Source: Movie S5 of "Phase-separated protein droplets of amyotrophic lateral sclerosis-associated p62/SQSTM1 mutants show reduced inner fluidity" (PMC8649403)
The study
P62 is an adaptor protein for selective autophagy that also binds KEAP1, a regulator of the NRF2 stress response. In cells it gathers into p62-positive structures. The authors compare wild-type p62 with missense mutants, several linked to amyotrophic lateral sclerosis (ALS) and frontotemporal degeneration (FTD), located in or near the LC3-binding and KEAP1-binding regions.

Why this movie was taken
It is one of ten matching time-lapse movies (S1 to S10), one for wild-type p62 and one for each mutant. This one shows the ALS/FTD-related mutant K344E. According to the text, the cells are human Huh-1 cells lacking their own p62, in which GFP-tagged p62 is switched on with doxycycline for 48 h. Single panel, greyscale: the bright signal is GFP-p62 K344E; no other marker is described. The printed clock runs from 0 m to 2 h 59 m. Scale bar 10 µm. The frame interval is not stated.

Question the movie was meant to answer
How do the GFP-p62 K344E structures behave over time in living cells, in position, shape, size and number?

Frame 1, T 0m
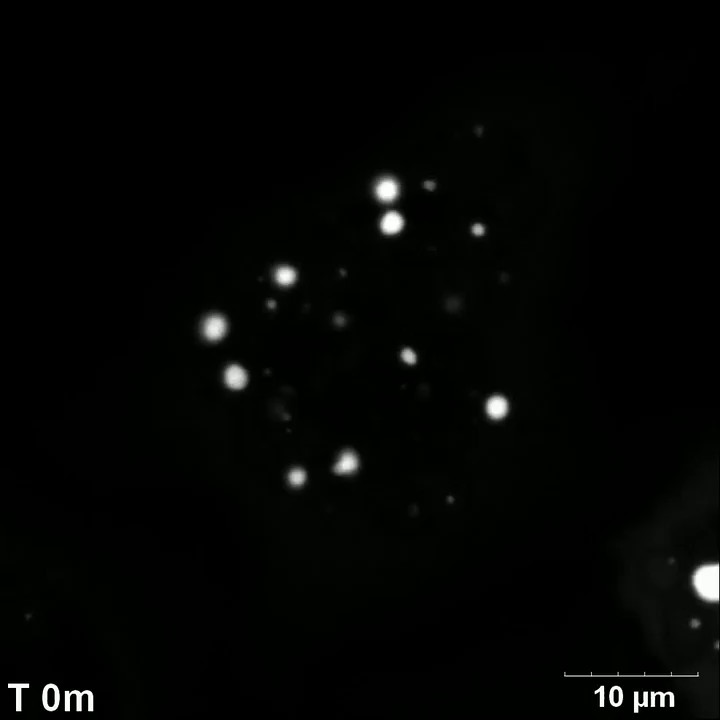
In this human Huh-1 cell, the only p62 is the doxycycline-induced GFP-tagged K344E mutant, and after 48 h most of its visible signal is concentrated in discrete bodies. In other work, p62 polymerises through its PB1 domain and binds ubiquitinated proteins through its UBA domain, and together they condense into droplet-like bodies. Its LC3-interacting region normally connects these bodies to forming autophagosomes, which carry them to lysosomes. The adjacent KEAP1-binding region can hold KEAP1 away from NRF2, favouring the stress response. K344E lies between these two motifs and swaps a positive charge for a negative one, yet in binding assays elsewhere it still bound both LC3B and KEAP1 about as well as wild type (PMC5062946). Any defect may therefore lie in the bodies themselves, so it matters whether they move, meet, merge, change shape or disappear.

The mutant clearly still assembles: the central cell holds about eight or nine bright bodies, most near-round and up to roughly 2 µm across, among smaller, dimmer ones that may be smaller assemblies or lie out of focus. The rounded outlines suggest liquid-like condensates, but shape alone cannot prove fluidity. One body has a side lobe, perhaps two bodies touching or partway through fusing. Diffuse cytoplasmic p62 is faint at this display setting. A neighbouring cell has more diffuse signal and a larger body, suggesting that expression varies between cells.

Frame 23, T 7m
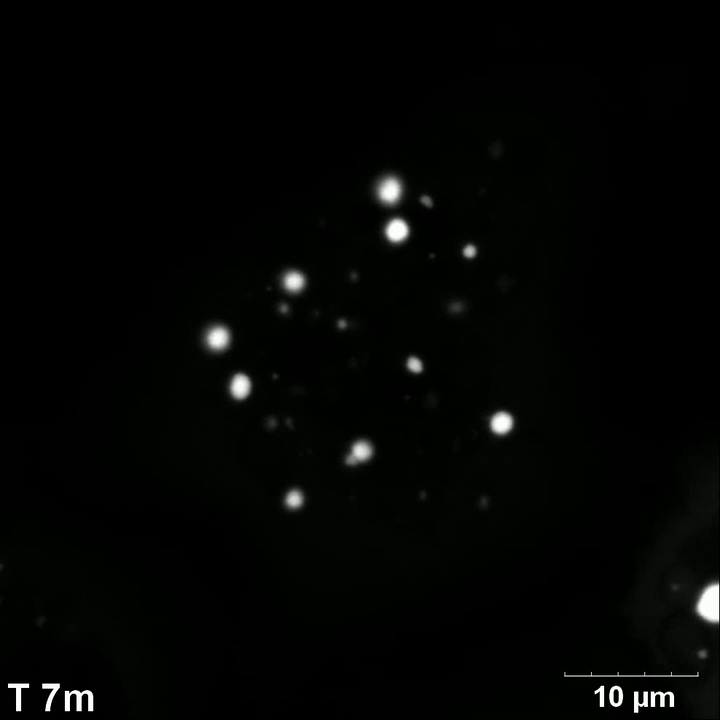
The K344E bodies keep their identity over these seven minutes while the cytoplasm jostles them: every bright body in the central cell can be followed through, and none fuses, splits or vanishes. The most informative is the lobed one. Its small lobe comes away within a minute or two, sits up to about 2 µm centre to centre from its larger partner, then returns and touches it again. This makes the lobe more likely a separate small body than a fusion in progress, as I suggested earlier, though brief tethering or overlap in depth remains possible. Proximity is evidently not enough for rapid coalescence, perhaps because the bodies are viscous or gel-like, or their surfaces never truly met.

Neighbours shift independently, the lobed body moving from about 4 to 6 µm from its nearest large neighbour, probably through cytoplasmic stirring and cytoskeletal forces. One peripheral body looks more oval, from deformation or simply from turning.

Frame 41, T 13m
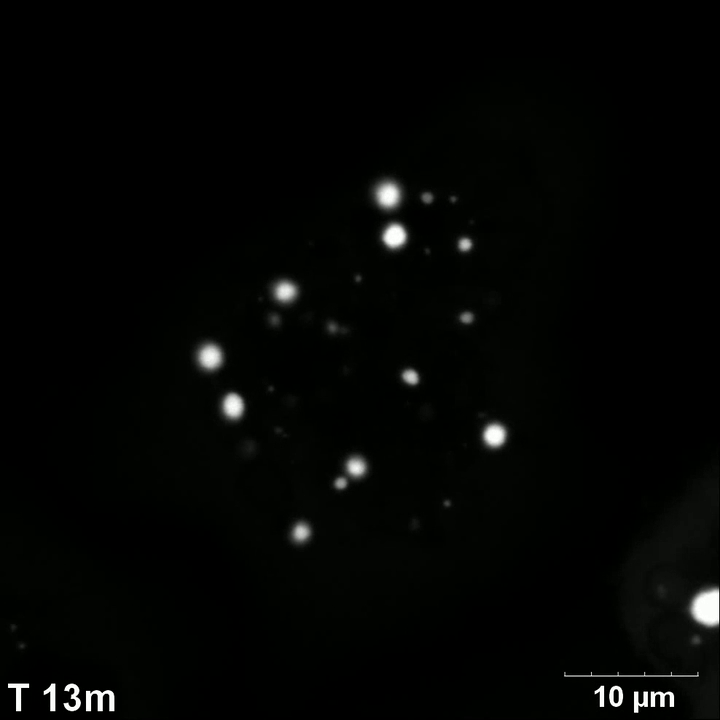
The K344E bodies remain discrete while the cytoplasm around them deforms, and again none of the bright ones fuses, splits or disappears. The small body beside its larger partner pulls away gradually, from about 1.1 to 1.7 µm centre to centre, until a dark gap separates them. This second parting supports two distinct bodies that touch or overlap in depth, rather than a fusion, though a loose tether could still hold them together.

Motion varies across the cell: the lowest body travels about 2.5 µm, whereas the two uppermost barely move and stay about 3 µm apart. The whole array therefore lengthens by roughly 2 µm, probably because cytoplasmic flow or a change in cell shape carries the bodies along; nothing here requires motor-driven transport of each one. The peripheral oval body stays oval throughout, which would fit slow relaxation or confinement by surrounding structures. A dim body sharpens, probably by moving into focus rather than growing.

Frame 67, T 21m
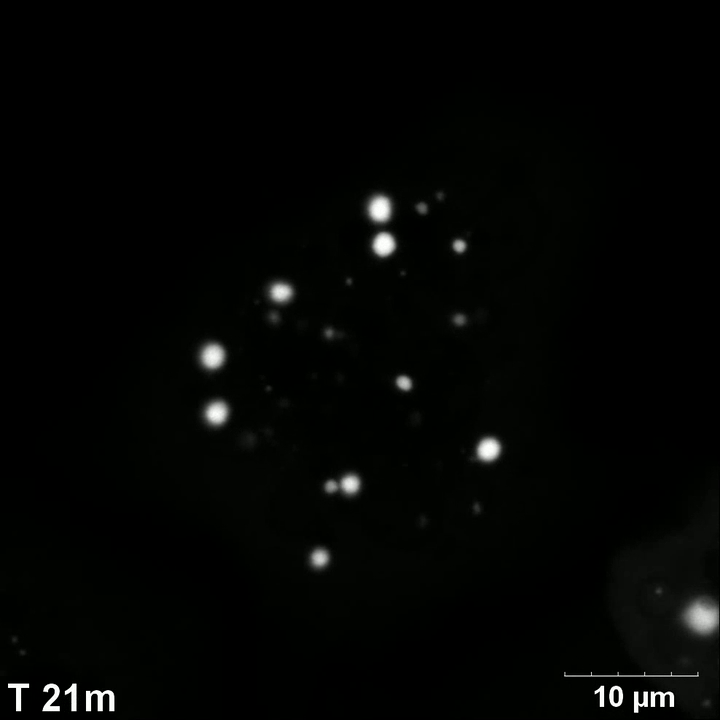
The K344E bodies still move as separate objects, and again none of the bright ones merges, splits or vanishes. The lowest body covers most of its displacement, nearly 2 µm, in one shift between about 14 and 16 minutes, while the body above it moves much less. So flow or cell-shape change shared by all bodies cannot explain everything; local cytoskeletal pulling or release from confinement is plausible, though motors cannot be identified here.

The small satellite swings around its larger partner while the pair drifts more than 1 µm, staying about 1.3 to 1.7 µm centre to centre. Staying together strengthens the case for a tether or shared confinement. The two uppermost bodies close from about 3.1 to 2.6 µm without joining.

The peripheral oval body has become rounder, so its shape was not fixed; relaxation or turning could explain this. A smaller central body remains oval at the same angle, while the upper of the close pair elongates slightly. The neighbouring cell's large body dims and blurs, probably by leaving focus rather than by degradation.

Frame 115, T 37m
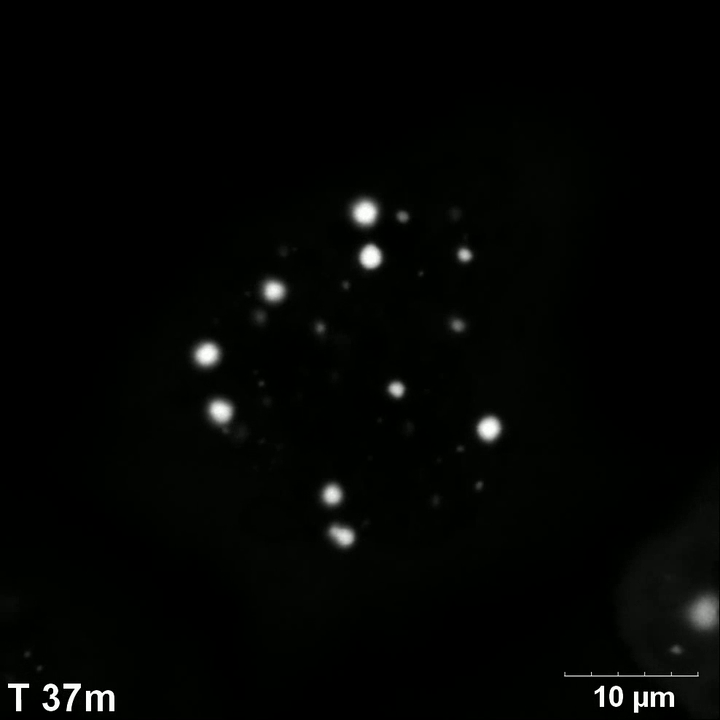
The small K344E body changes partners, weakening my earlier case for a lasting tether to its original neighbour. The lowest body and the original pair come together first, the two larger bodies closing from about 6 to 3.5 µm by 32 minutes. The satellite swings into the gap and, between about 32 and 35 minutes, crosses to the lowest body. By 37 minutes it forms a lobe there, roughly 0.8 µm centre to centre. The two remain distinguishable, so this could be docking, slow fusion or overlap in depth. Local cytoskeletal forces or cytoplasmic stirring probably deliver it, while any adhesion between bodies must be reversible.

The uppermost pair stays close without merging, then separates from about 2.5 to 3.3 µm after 32 minutes. Its upper member and the small central oval body both become rounder, consistent with deformable condensates relaxing, though turning could look the same. The large bodies all persist, giving no visible sign of clearance.

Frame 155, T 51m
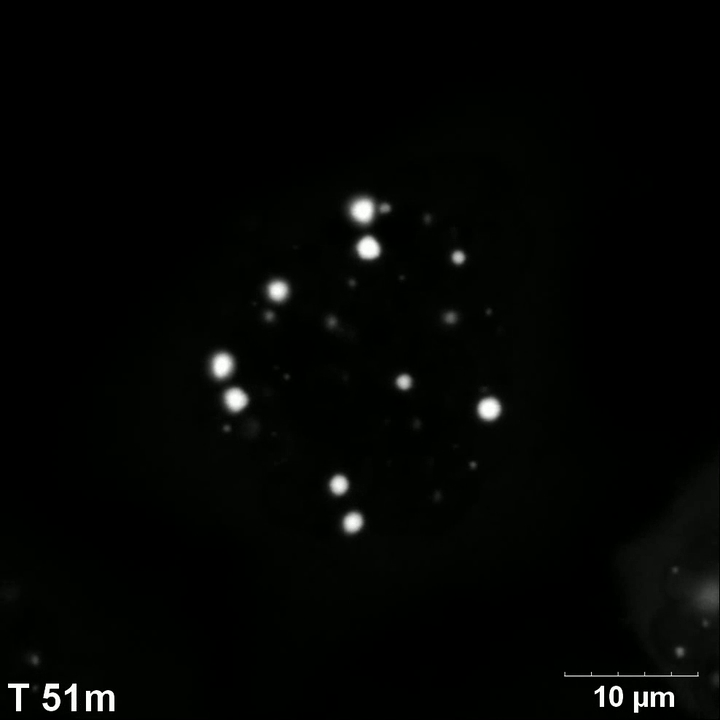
The docked small K344E body is absorbed by the lowest body: the two-lobed outline at 37 minutes becomes a tapered oval by 40 to 42, and a nearly round single body by about 46. No separate satellite reappears by 51 minutes, and the lowest body keeps about half as much again of the total p62 signal it had before docking. That sustained gain, with rounding, fits real coalescence under surface tension better than overlap in depth. Taking several minutes at this micron scale, it points to a viscous, slowly flowing condensate or a resistant interface. It does not exclude gel-like material: in other work on Huh-1 cells, p62 bodies that recover slowly after bleaching were classed as gels, yet still fused occasionally (PMC7782522).

Another body, the lower of the pair at the left edge of the array, develops a blunt side lobe around 42 minutes and becomes largely round again by 48 to 51. It may have taken in a small body, or been deformed by local forces; no incoming partner is clearly seen.

Its larger neighbour meanwhile closes from about 4.4 to 2.8 µm without merging. The uppermost pair opens to about 3.5 to 3.8 µm, then returns to 2.8 µm, also unmerged. All the large bodies persist, with no visible clearance.

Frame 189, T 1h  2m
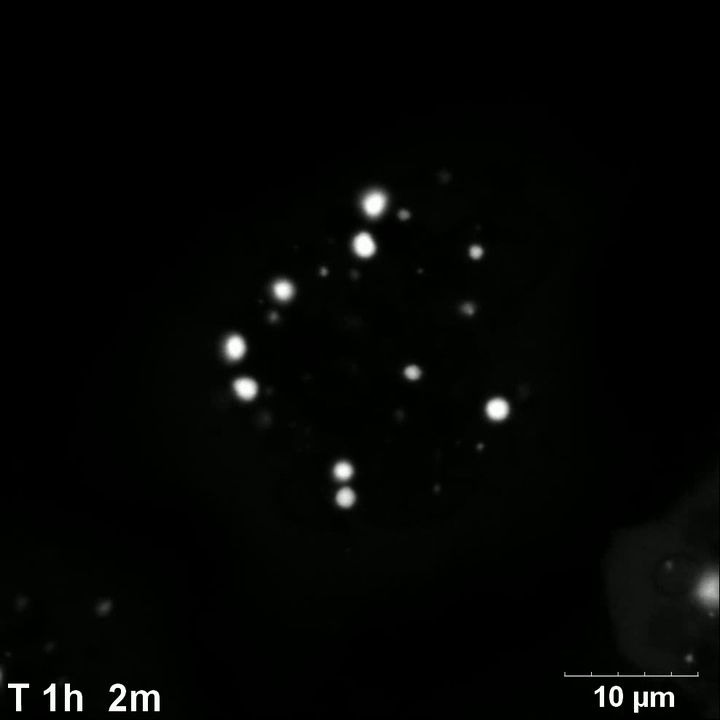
The K344E bodies approach and part reversibly, so here again proximity does not commit them to coalescence. The lowest two first separate, from about 3.0 to 3.8 µm centre to centre by 54 minutes, then the lowest is carried back to about 2.5 µm by 56 and 2.0 µm by 1 h. This abrupt return is probably local cytoskeletal pulling or recoil of confining structures. A narrow gap remains, so they have not fused. No satellite emerges from the lowest body, supporting its earlier absorption.

The lower of the left pair becomes oval again by 53 minutes and stays so, while the lower of the uppermost pair tapers toward its neighbour, then becomes oval. Such changes suggest deformable material under local forces, although small unresolved mergers or turning could contribute. Beside the uppermost body, a dim satellite drifts from about 1.7 to 2.4 µm.

The neighbour's large body brightens again, favouring focus over degradation for its earlier dimming. All the large bodies in the central cell persist.

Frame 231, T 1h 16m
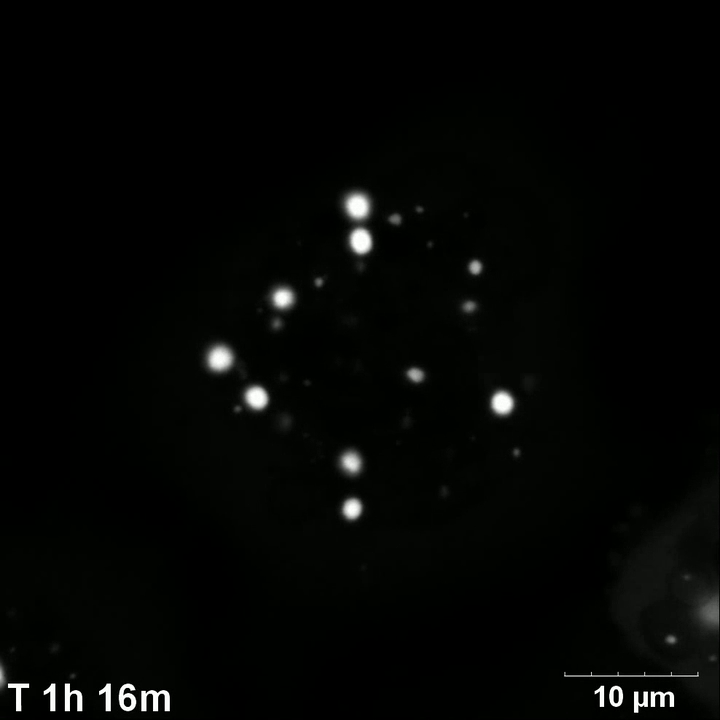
The K344E bodies keep being rearranged in short, local steps, and again none of the bright ones fuses, splits or disappears. The lowest pair springs apart from about 2.0 to 3.2 µm within two minutes, reaches nearly 4 µm by 1h 9m, then settles near 3.5 µm. Their close approach therefore did not lead to fusion, and any adhesion was weak enough to be overcome.

A second step falls between 1h 11m and 1h 14m. The upper body of the left pair shifts outward, widening that gap from about 3.1 to 4.0 µm, while the uppermost pair closes from about 3.3 to 2.4 µm without joining. Such near-simultaneous moves in different directions suggest a local cytoskeletal or membrane rearrangement, perhaps a release of confinement, rather than uniform drift. The displaced left body also turns from oval to round, consistent with relaxation once freed, but it blurs too, so turning or a focus change could explain this. The persistence of the large bodies gives no visible evidence of clearance.

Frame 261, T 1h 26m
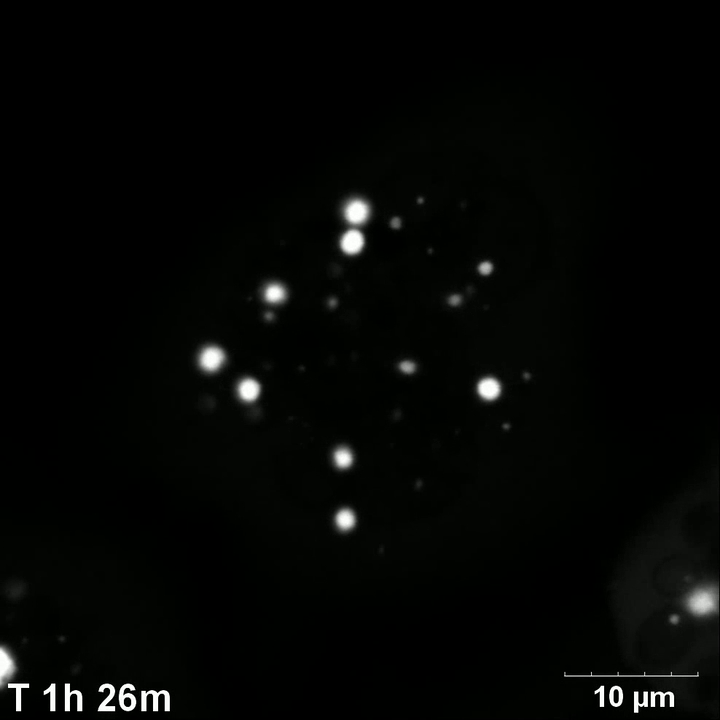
The K344E bodies keep shifting relative to one another without fusing, which extends the evidence that contact-range proximity does not ensure coalescence. The uppermost pair closes from about 2.6 to 2.1 µm, mostly between 1h 19m and 1h 21m, then stays near 2.1 to 2.3 µm with its edges almost touching. Both bodies remain distinct over these five minutes, so either their surfaces still do not meet, perhaps because they lie at different depths or membrane separates them, or the interface resists fusion.

Elsewhere the lowest pair separates gradually, from about 3.5 to 4.6 µm. The left pair instead closes from about 4.1 to 3.2 µm, then reopens to 3.6 µm. These opposing movements, atop a small shared drift, again favour local cytoplasmic or cytoskeletal forces. The small central body stays oval while its long axis rotates, so at least part of its shape change is turning. A faint satellite stays about 2 µm from the upper-left body, and all the large bodies persist.

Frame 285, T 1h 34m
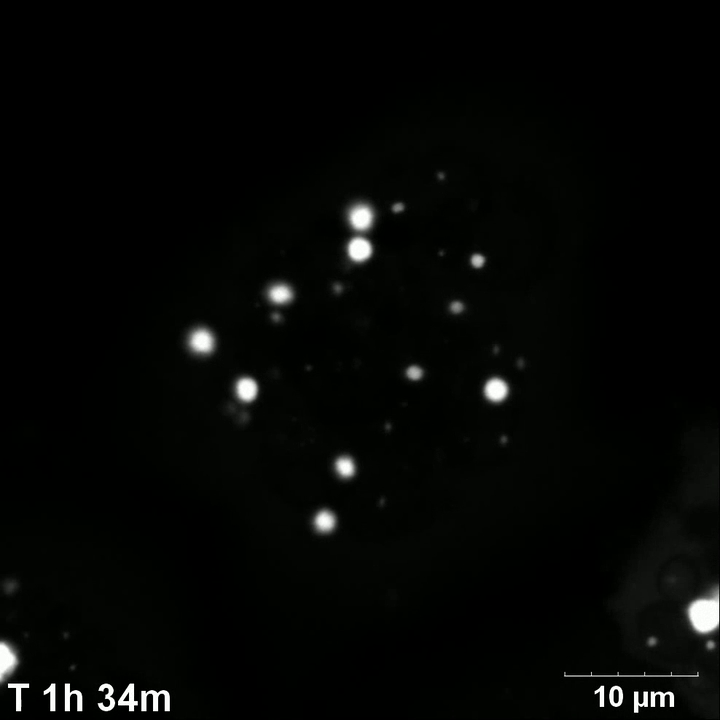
The K344E bodies again move individually. The clearest case is the upper body of the left pair: it closes on its neighbour from about 3.7 to 3.2 µm by 1h 31m, then jumps nearly 2 µm by 1h 33m, opening the gap to about 4.9 µm. Its nearest large neighbours hardly move during that step, so bulk flow or whole-cell movement cannot explain it. A cytoskeletal pull, or sudden release from surrounding membranes or filaments, is more likely; this same body made an earlier outward step, perhaps by the same mechanism.

The lower partner elongates around 1h 29m, stays oval as they separate, and is less elongated by 1h 34m. Local squeezing of a deformable condensate would fit, but it may be turning or overlapping a small body; dim satellites lie beside it, with no uptake seen.

The uppermost pair remains unfused at about 2.3 to 2.7 µm, which extends the evidence for a barrier, depth separation or slow coalescence. All large bodies persist.

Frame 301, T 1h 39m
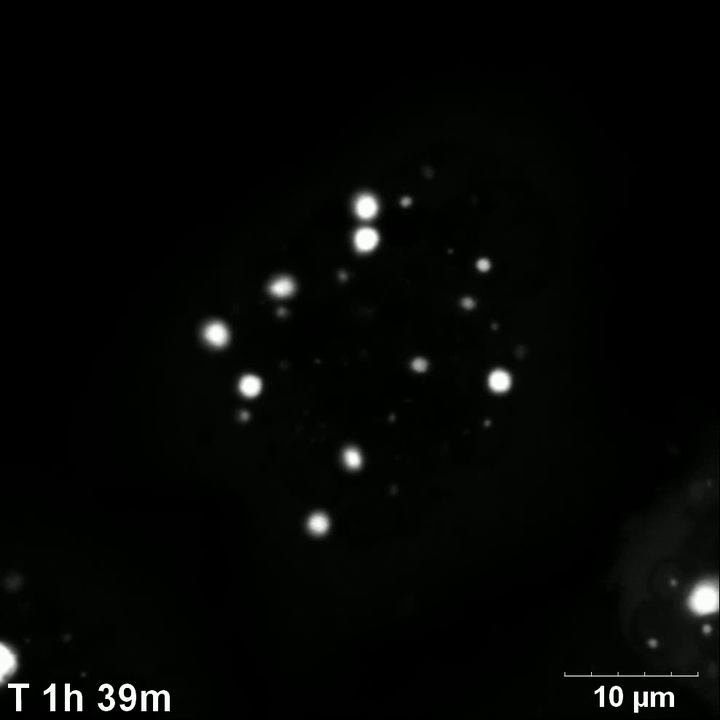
The K344E bodies remain a set of separate condensates, with one brief local rearrangement and no visible merger, splitting or loss among the bright ones. The lowest pair parts from about 4.4 to 5.5 µm by 1h 36m, then stays near that spacing. A move that starts and stops this way again suggests a short pull or release from local confinement rather than steady drift. The left pair, which jumped apart earlier, now largely holds its wider spacing (4.9 to 4.6 µm), so that displacement was not quickly reversed by elastic recoil.

The lower body of the left pair becomes round again, consistent with relaxation of a deformable condensate, though turning remains possible. Beside it, two dim satellites draw together and appear as one compact spot from about 1h 37m, roughly 2.3 µm from the larger body. They may have fused, but overlap or one leaving focus would look the same.

The uppermost pair stays unmerged at about 2.4 µm, so its long proximity still has not led to coalescence.

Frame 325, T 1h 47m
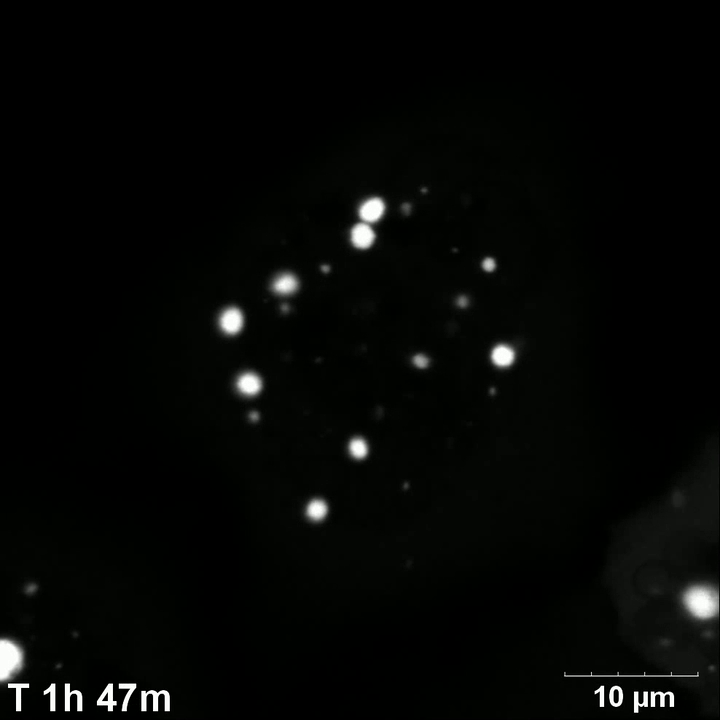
The K344E bodies are pushed or pulled individually, and one now shows a brief, partly reversed excursion. Between 1h 43m and 1h 45m, the upper body of the left pair darts toward its upper neighbour, narrowing that spacing from about 5.5 to 3.8 µm, then falls back to about 4.8 µm by 1h 46m without contact. It looks oval at the peak and less so afterwards. A transient cytoskeletal pull with partial elastic recoil would fit; this body's earlier outward jump showed no such quick return.

The uppermost pair stays near 2.6 µm until 1h 45m, then closes to about 2.1 µm as the upper member elongates and tilts. Their edges now seem to touch, but a notch still separates them: possible contact or overlap in depth, not yet fusion.

On the opposite side, one body and its dim companion shift about 2 µm together while nearby bodies barely move, suggesting local flow or shared confinement. All the large bodies persist.

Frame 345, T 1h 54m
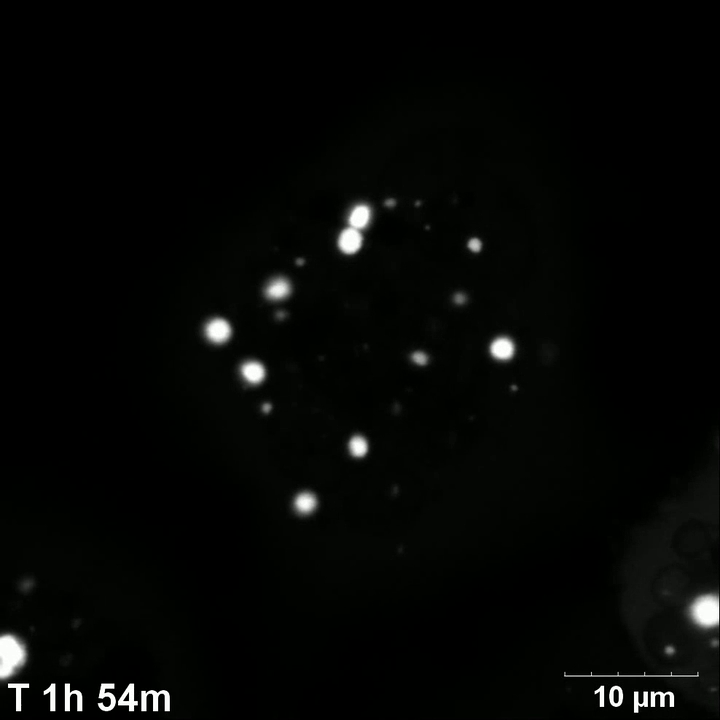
The K344E bodies at the top of the cell have reached near-contact without fusing. The uppermost pair reopens from about 2.1 to 2.5 µm at 1h 50m, then closes to about 2.0 µm by 1h 54m, with a notch still separating them. Reopening shows that any contact at 1h 47m was reversible. Since the lowest body apparently absorbed its satellite within minutes, a viscous interface is possible, but separation in depth or intervening membrane could also delay this pair.

The left pair approaches steadily instead, from about 4.9 to 4.1 µm, and its upper member rounds up, consistent with relaxation after its earlier excursion. On the opposite side, the dim companion swings past its nearly stationary partner between 1h 52m and 1h 54m, weakening my suggestion of shared confinement.

In the neighbouring cell, rounded compartments a few micrometres wide show thin rims that exclude p62, while their interiors keep a diffuse signal only moderately weaker than the surrounding cytoplasm; one also contains small p62 spots. They may be cytoplasm enclosed by membrane or organelles, or vacuoles or lipid droplets with light from other depths overlying them. Similar crowding could confine the bodies. All the large bodies in the central cell persist.

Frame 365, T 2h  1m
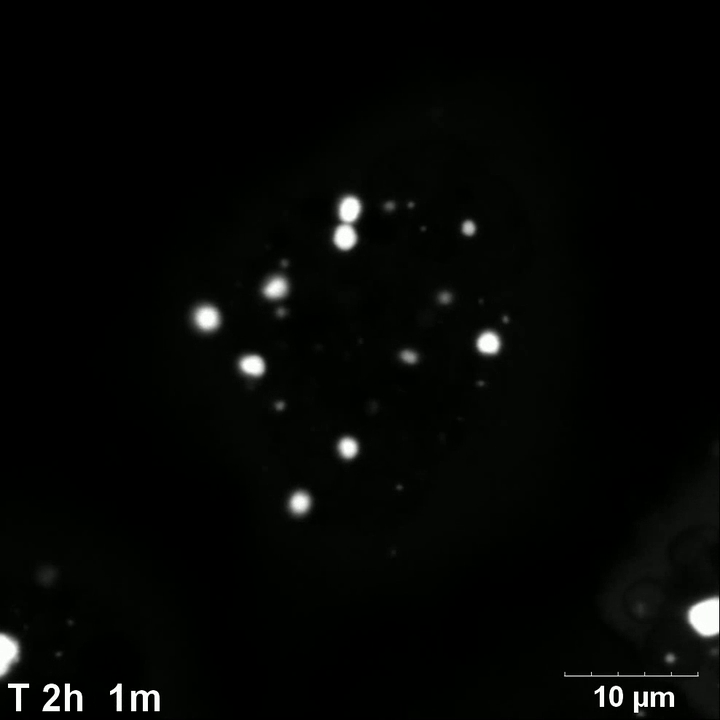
The K344E bodies show reversible encounters at small scale too. A tiny dim body approaches the large one on the side opposite the left pair, from about 2.4 µm at 1h 57m to 1.3 µm at 1h 58m, almost touching. It reappears about 2.2 µm away by 2h 1m, if this is the same particle throughout. Small assemblies therefore are not reliably absorbed on meeting; cytoplasmic stirring can carry them past, or they may cross at a different depth.

The left pair parts from about 4.1 to 4.8 µm within roughly a minute, then largely holds that gap, again fitting a brief pull or release. Its lower body becomes more oval afterwards, through deformation, turning or overlap with a very dim spot beside it.

The uppermost pair stays at 2.0 to 2.2 µm, still unfused. Its lower member dims around 1h 56m and recovers, suggesting movement in depth, which modestly favours vertical offset as one reason they do not merge. All the large bodies persist.

